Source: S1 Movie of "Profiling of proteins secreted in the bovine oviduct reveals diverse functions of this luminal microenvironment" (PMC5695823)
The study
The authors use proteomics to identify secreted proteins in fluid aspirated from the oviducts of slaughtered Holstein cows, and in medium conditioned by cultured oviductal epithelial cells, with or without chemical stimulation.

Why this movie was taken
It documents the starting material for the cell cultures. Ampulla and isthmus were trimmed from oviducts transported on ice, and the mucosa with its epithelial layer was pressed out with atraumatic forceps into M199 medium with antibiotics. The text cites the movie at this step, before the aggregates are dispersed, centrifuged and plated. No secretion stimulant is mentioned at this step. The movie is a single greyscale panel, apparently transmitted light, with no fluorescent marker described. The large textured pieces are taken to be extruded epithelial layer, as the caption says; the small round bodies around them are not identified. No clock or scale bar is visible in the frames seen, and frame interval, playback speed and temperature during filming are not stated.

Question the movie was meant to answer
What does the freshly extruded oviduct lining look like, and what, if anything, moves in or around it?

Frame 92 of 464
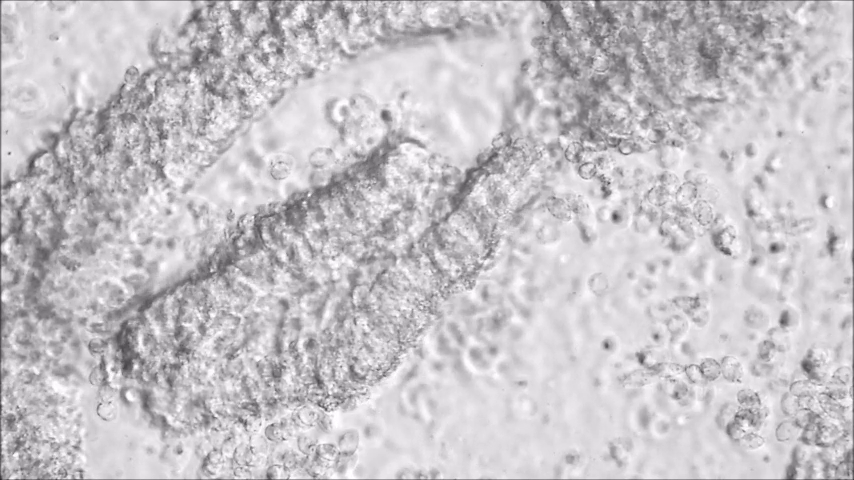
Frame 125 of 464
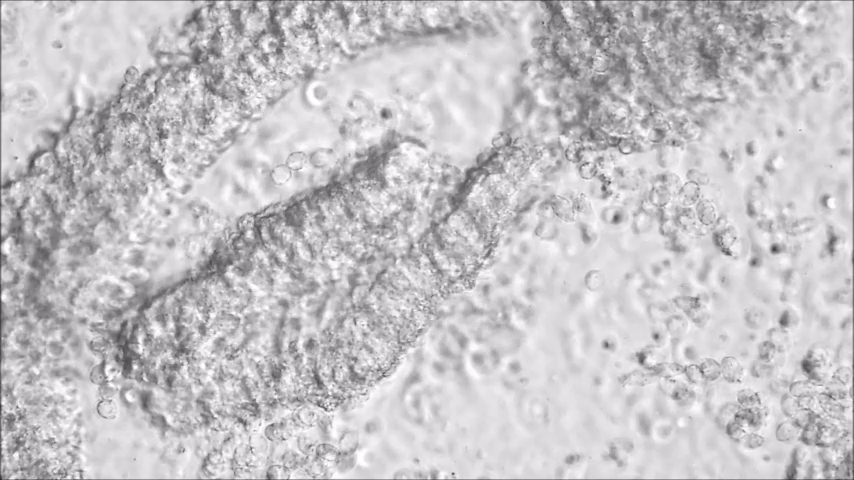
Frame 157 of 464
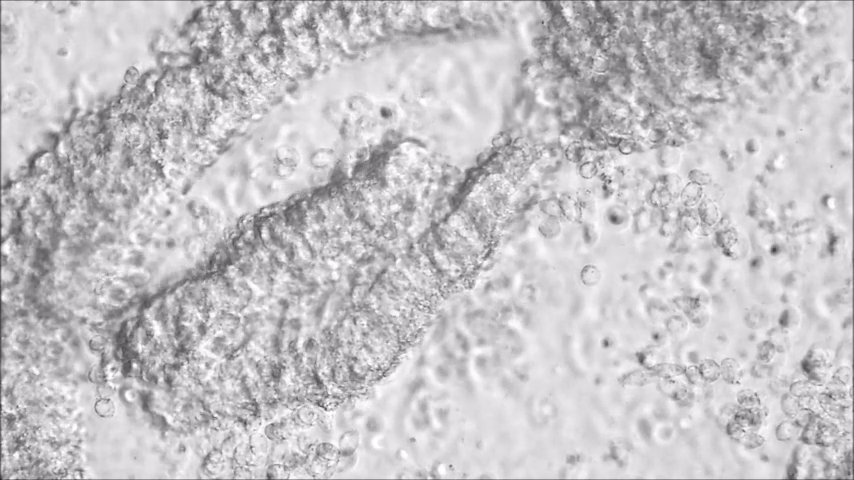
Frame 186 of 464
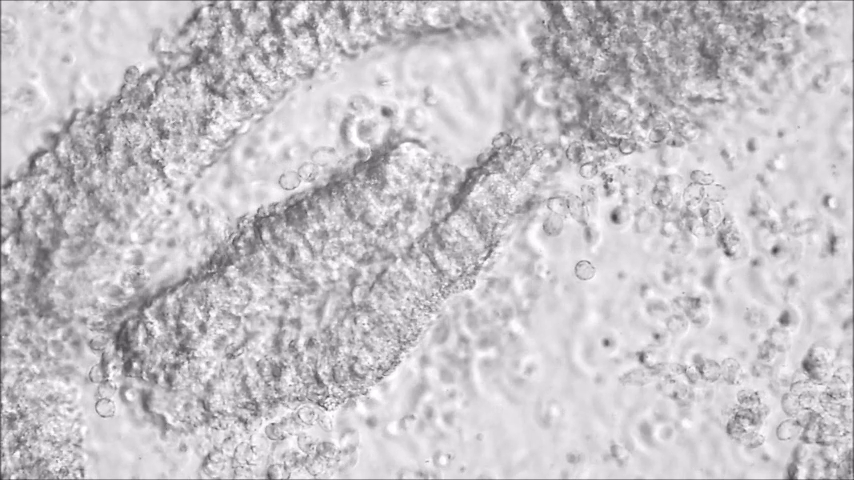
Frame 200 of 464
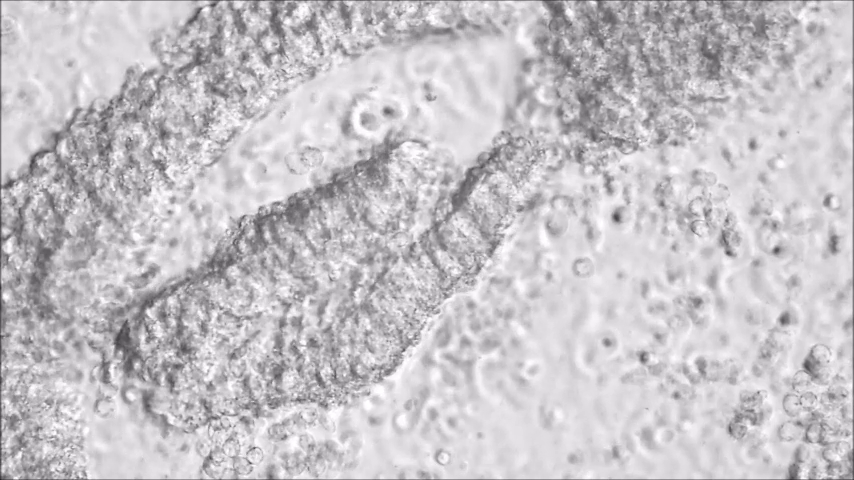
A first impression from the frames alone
The cleft between two epithelial surfaces traps a pair of bodies, which keeps tumbling near one spot. Seen: the pair tumbles mainly in one sense. It makes an excursion toward the central piece and along the return path (about 186-242). After a stretch in which its identity is uncertain, a matching pair turns again near the same midcleft spot from about 300 to 453. It has little net travel there, while other bodies run along the walls. Inference: opposed ciliary surface flows make a closed vortex with a retention zone, so material is held and rotated rather than cleared. If fold crevices do this in vivo, they could keep secretions or gametes near the epithelium. The notes use the tumbling as proof of flow but do not develop retention as a function.

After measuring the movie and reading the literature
Eddy between oviduct flaps turns a cell pair
In one gap between two pieces of freshly removed cow oviduct lining the fluid circulates in one sense, and one pair of touching round bodies tumbles and circles near the centre for nearly the whole clip instead of being swept out.

Three tests that the trapping claim needs cannot be done here: stopping the cilia, adding beads, and looking at a second cleft. Two that could be done fell short. No tracked body apart from the pair completes a loop (0 of 234 moving tracks span over 180 degrees), and seeded paths in the measured flow close in only 45 of 144 cases, or 10 of 144 with the pair masked.

What is seen is still clear. Freshly extruded cow oviduct lining lies as an upper strip and a central piece with a wedge of fluid between. One pair of touching, thin-rimmed bodies tumbles there. It is present, though defocused, from frame 1 and can be followed to about 460. The gap in identity coincides with a focus change, and averaged frames show a continuous blurred body. Over frames 4-454 it covers about 297 px but ends 22 px from its start. Tumbling is counter-clockwise in 5 of 5 stretches and 40 of 44 steps, and the reported excursion is a closed orbit of 1.16 turns in the same sense.

The fluid circulates the same way. With the pair excluded, 222 of 234 moving tracks run counter-clockwise round the cleft and 12 clockwise; shuffled frames give none and tissue five. With the pair masked, 95-100% of in-fluid points on two loops agree in each of three time windows. Flow reverses across the cleft. Two bright bodies cross from the central-piece side to the strip.

So one-sense circulation is shown. Cilia as its cause are inferred from the caption, opposite flow on facing edges and weak local flicker. The pair turns 3-5 times faster than the correlation field predicts, which I attribute, untested, to averaging over depth and clipping. A fixed body sits beside the pair, so a mucus tether may help to hold it.

Retention is counted for one pair in one cleft. The contrast with bodies that are cleared is weak, and the geometry may be how loose pieces settled. A function in the living oviduct is not supported by this clip.

The passages read of the source paper, Fig 1 and S2 Fig describe no flow. The nearest paper opened is an airway simulation in which swirls trap tracers; cow oviduct studies track beads for speed. What remains new is one live example between two oviduct surfaces, a modest new case of a known kind.

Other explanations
1. TETHER OR ADHESION (about 25%, possibly with the flow). For: the pair stays within about 55 px of a fixed body at (322,157) that seems to belong to a cluster on the central piece and comes very close to or overlaps it in projection at about 184-196 and 338-364; only the pair, and no tracked free body, is seen to close a loop; transparent mucus would not show. Against: no strand seen, the pair circles its own mean position, and its senses match the fluid. Simple dish adhesion is excluded by travel and out-of-plane tumbling.

2. A DIFFERENT PAIR AFTER 242 (about 7%). For: rims unresolved about 228-270. Against: continuous blurred body, same size and doublet form.

3. DRIFT, FOCUS OR STAGE ARTEFACT (under 3% for the motion). Focus changes explain the vanishing; image shift is at most 4 px, and opposite motions on two walls cannot come from a shift.

4. NON-CILIARY FLOW such as settling or dish convection (about 15%). For: no stopped-cilia control, no clock, weak flicker evidence. Against: flow is opposite along the two facing edges.

5. A SPECIAL RETENTION FUNCTION of fold crevices (under 10% on this evidence). Holding is counted for 1 pair only; the two bright bodies also turn across the mouth, so the reader's contrast with bodies that are cleared is weak; 3 moving tracks end near the mouth (x > 385), so exit is not excluded. Loose pieces may have settled like this by chance.

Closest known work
NEAREST: PMC12779159 (opened at passages), simulation of ciliated airway tissue: cilia form swirls in which tracers can be trapped, in some phase-lag cases all of them. Same: cilia-driven eddies hold particles. Differs: simulation, swirls over a single surface. It cites swirls in human bronchial cultures. Left as new here: one live example of one-sense circulation between two facing oviduct pieces with one pair held near its centre.

PMC6659645 (opened at passages), cow oviduct: beads tracked moving between tubal folds. Differs: transport speed only; no eddy in the passages.

PMC4832340 (opened at passages), cow ampulla: bead speed with and without lipopolysaccharide. Differs: opened-out tissue, speed only.

PMC7536416 (opened at passages), cow sperm reservoir: unbound immotile sperm are flushed away by ciliary current. Differs: clearance, no eddy in the passages.

PMC7616087 (opened at passages), frog skin: cilia bundles act as active vortices. Differs: bundle scale.

PMC13128679 (opened at passages), mouse ampulla: folds contact the oocyte complex. Differs: no eddy in the passages.

Ten searches gave no title or opening describing an eddy between oviduct folds; open papers, titles and abstracts only.

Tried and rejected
First correlation run: one picture, no printed values; visual cue only.
First orientation script: software error, rerun.
First masked-flow and tracking run: no output; split and rerun.
Lag-3 correlation with an 8-px limit: clips fast wall flow; lags 1, 2 and 4 added on a transect and lag 2 with a 12-px limit on the grid.
Closed-path test on flow fields: 8 of 8 seeds in one early field did not hold up: 0 of 8 in each of two later fields, and 45 of 144 or 10 of 144 on finer grids. Withdrawn as proof of closure.
Automatic tracking of the bright body: stuck near (343,116) from about frame 100; eye tracking kept.
Flicker power as proof of cilia: does not separate edges from controls by region.
Automatic orientation of the pair: not attempted because defocus and overlap hide rims.

